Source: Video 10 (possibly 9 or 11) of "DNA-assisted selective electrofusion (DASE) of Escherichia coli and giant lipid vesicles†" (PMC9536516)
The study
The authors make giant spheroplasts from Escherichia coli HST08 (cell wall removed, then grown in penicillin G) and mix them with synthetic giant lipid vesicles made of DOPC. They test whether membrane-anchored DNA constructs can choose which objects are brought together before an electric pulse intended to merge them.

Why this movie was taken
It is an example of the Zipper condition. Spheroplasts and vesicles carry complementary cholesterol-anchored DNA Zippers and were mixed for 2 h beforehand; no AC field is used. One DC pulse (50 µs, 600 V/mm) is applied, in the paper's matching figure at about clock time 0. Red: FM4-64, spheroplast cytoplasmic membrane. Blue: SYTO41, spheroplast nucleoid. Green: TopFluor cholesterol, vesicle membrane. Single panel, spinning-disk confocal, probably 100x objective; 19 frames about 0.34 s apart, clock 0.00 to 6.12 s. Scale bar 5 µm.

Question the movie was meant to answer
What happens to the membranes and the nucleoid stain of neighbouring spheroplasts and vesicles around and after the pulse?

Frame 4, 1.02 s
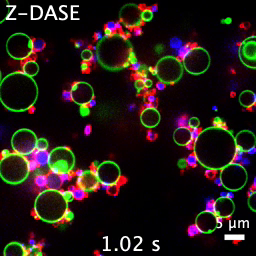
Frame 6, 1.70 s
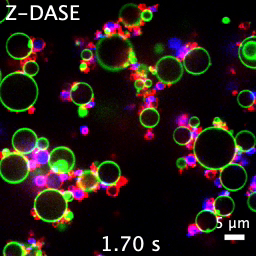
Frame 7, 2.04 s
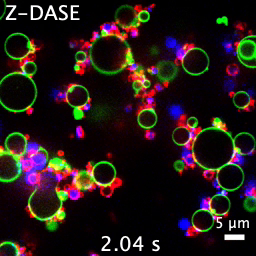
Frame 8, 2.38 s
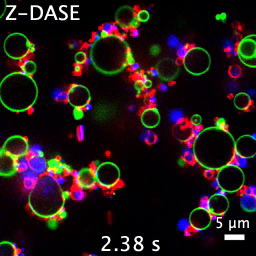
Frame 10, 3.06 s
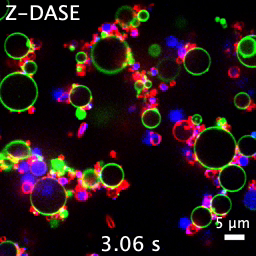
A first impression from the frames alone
Released nucleoids seem to exit toward the same side in separate clusters. Seen: from the first post-pulse frames, most SYTO41 masses lying outside collapsed FM4-64 membranes are on the left or upper-left of their ghost. Several loosely held clusters also step left in the same interval and do not recoil, while some large vesicles barely move. Established: DNA is negatively charged; with a free-solution mobility of about 3e-8 m²/(V s), a 50 µs pulse at 600 V/mm could move it about 1 µm. Inference: the field may open one pole and pull the chromosome out through it, so release would be partly electrophoretic rather than random osmotic lysis. A flow pulse toward the same side could do the same. One upper-right mass was already offset before the pulse, so the sample is small and not clean.

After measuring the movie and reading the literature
Four burst cells lose DNA leftward, cause unproven
After one electric pulse, the DNA of four of four scorable burst bacterial spheroplasts came to lie to the left of the emptied membrane, across rather than along the field direction suggested by other movies of the study, and the count is too small to say whether a sideways jolt, neighbouring vesicles or chance is the cause.

First, what could not be tested: polarity and field axis are not given for this recording, and no reversal exists. The electrophoretic reading therefore cannot be tested directly, and the indirect tests go against it.

What is seen is modest. The pulse bursts some wall-less bacteria instead of fusing them. In four of four scorable cells, DNA that was inside before the pulse lies to the left of the emptied membrane, about 2.6 um away, and stays there (p=0.014). Less selective measures are weaker: 8 of 15 automatic components are clearly left (p=0.055), and displacement from each nucleoid's own starting position gives p=0.19. In one cell the ghost lies to the right rather than the nucleoid having moved left. One mass named by the first reader was outside before the pulse, and the lower-left cluster cannot be scored.

Two artefacts were checked. Seven of seven tracked vesicle regions jump left just after the pulse; the field then mostly recoils, contrary to the note. The colours are exposed in sequence, so motion can fake an offset. It does so in s011, where the blue returns to its ring when motion stops. In the main movie the colours are registered from frame 9, so the lasting offset is real.

The proposed cause fits poorly. The paper draws the field vertically and its AC chains are vertical; in s004, YOYO-1 lights the lower side of 91% of 46 vesicles. If the axis is the same here, the exits lie about 70 degrees off it. They are also too far for a 50 us pull, and one cell empties after the first post-pulse frame. Jolt plus attachment is my best account, but not a proven one: three of four cells exit away from their vesicle, yet neighbouring vesicles keep a left shift in only two of four.

A preferred pole along the field remains possible. In s007 and s012, seven of seven hand-picked releases point up (p=0.003). Against that, one excluded mass makes it seven of eight (p=0.03), automatic detection in s007 gives four of six (p=0.63), and s012 is faint. The dye crescents sit at opposite poles in s004 and Fig. 8, so polarity may differ between recordings.

Polar asymmetry of electropermeabilisation is known for small dyes (PMC5910485). Figs 6 and S5 show only transfer into hybrids. I found no report of exit direction, in a short search. Deciding test: all lysed spheroplasts, known polarity and its reversal, no field motion.

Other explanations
1. Chance or selection, about 25%: p=0.014 hand-picked, but 0.055 automatic and 0.19 from own positions.
2. One field-facing pole opens preferentially, about 20% in this movie. For: siblings s007+s012, 7/7 hand-picked up, p=0.003. Against: with the excluded s007 mass 7/8, p=0.03; own-position vectors p=0.053; s007 automatic 4/6, p=0.63; s012 peaks only 6-36 grey levels; main exits mostly sideways; polarity not stated and the YOYO-1 crescent is at the bottom in s004 and the top in Fig. 8.
3. Direct electrophoretic pull in 50 us, about 5%. Against: off the inferred axis, about 2.6 um against about 0.9 um with the first reader's mobility, and D empties after the first post-pulse frame.
4. Sequential-channel artefact, about 5% for the lasting offset. It clearly acts in s011: blue is 6-7 px left of its ring in frames 8-10 while the field moves about 9 px per frame, and about +2 px by frame 12. Main channels are registered from frame 9.

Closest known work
PMC9536516 (source, opened in passages): same data, nucleoid transfer into hybrids, no directional release. PMC5910485 (opened in passages), the nearest: YO-PRO-1 and propidium entry into U-937 cells is biased to the anode- or cathode-facing side depending on pulse length. Same: pole asymmetry along the field. Different: small-dye entry in mammalian cells. Left as new: only a tentative, low-n side bias of whole-nucleoid release, off that axis in the main movie. PMC8588460 and PMC6544639 (abstract openings only): inconsistent polar calcium uptake; macropores in electroporated vesicles. No matching hit for nucleoid expulsion in five searches.

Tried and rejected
Channel offset as cause of the lasting main offset (rejected). Flow as a complete cause (local drift left in only 2 of 4). Whole-field correlation alone as drift (clusters move differently; blue can be pinned by burnt-in text in dim movies). Automatic components as the main test (contaminated by fused objects). Anode/cathode assignment from YOYO-1 crescents (side differs between recordings). In s007, a small mass near the upper-right spheroplast was first excluded because its source cell is unclear; it points down-right and is now counted as contrary. Template tracking of the small vesicle by A is unreliable after frame 10 (score below 0.7). Decoded folders of movies I had not opened were present in /data and were not used.

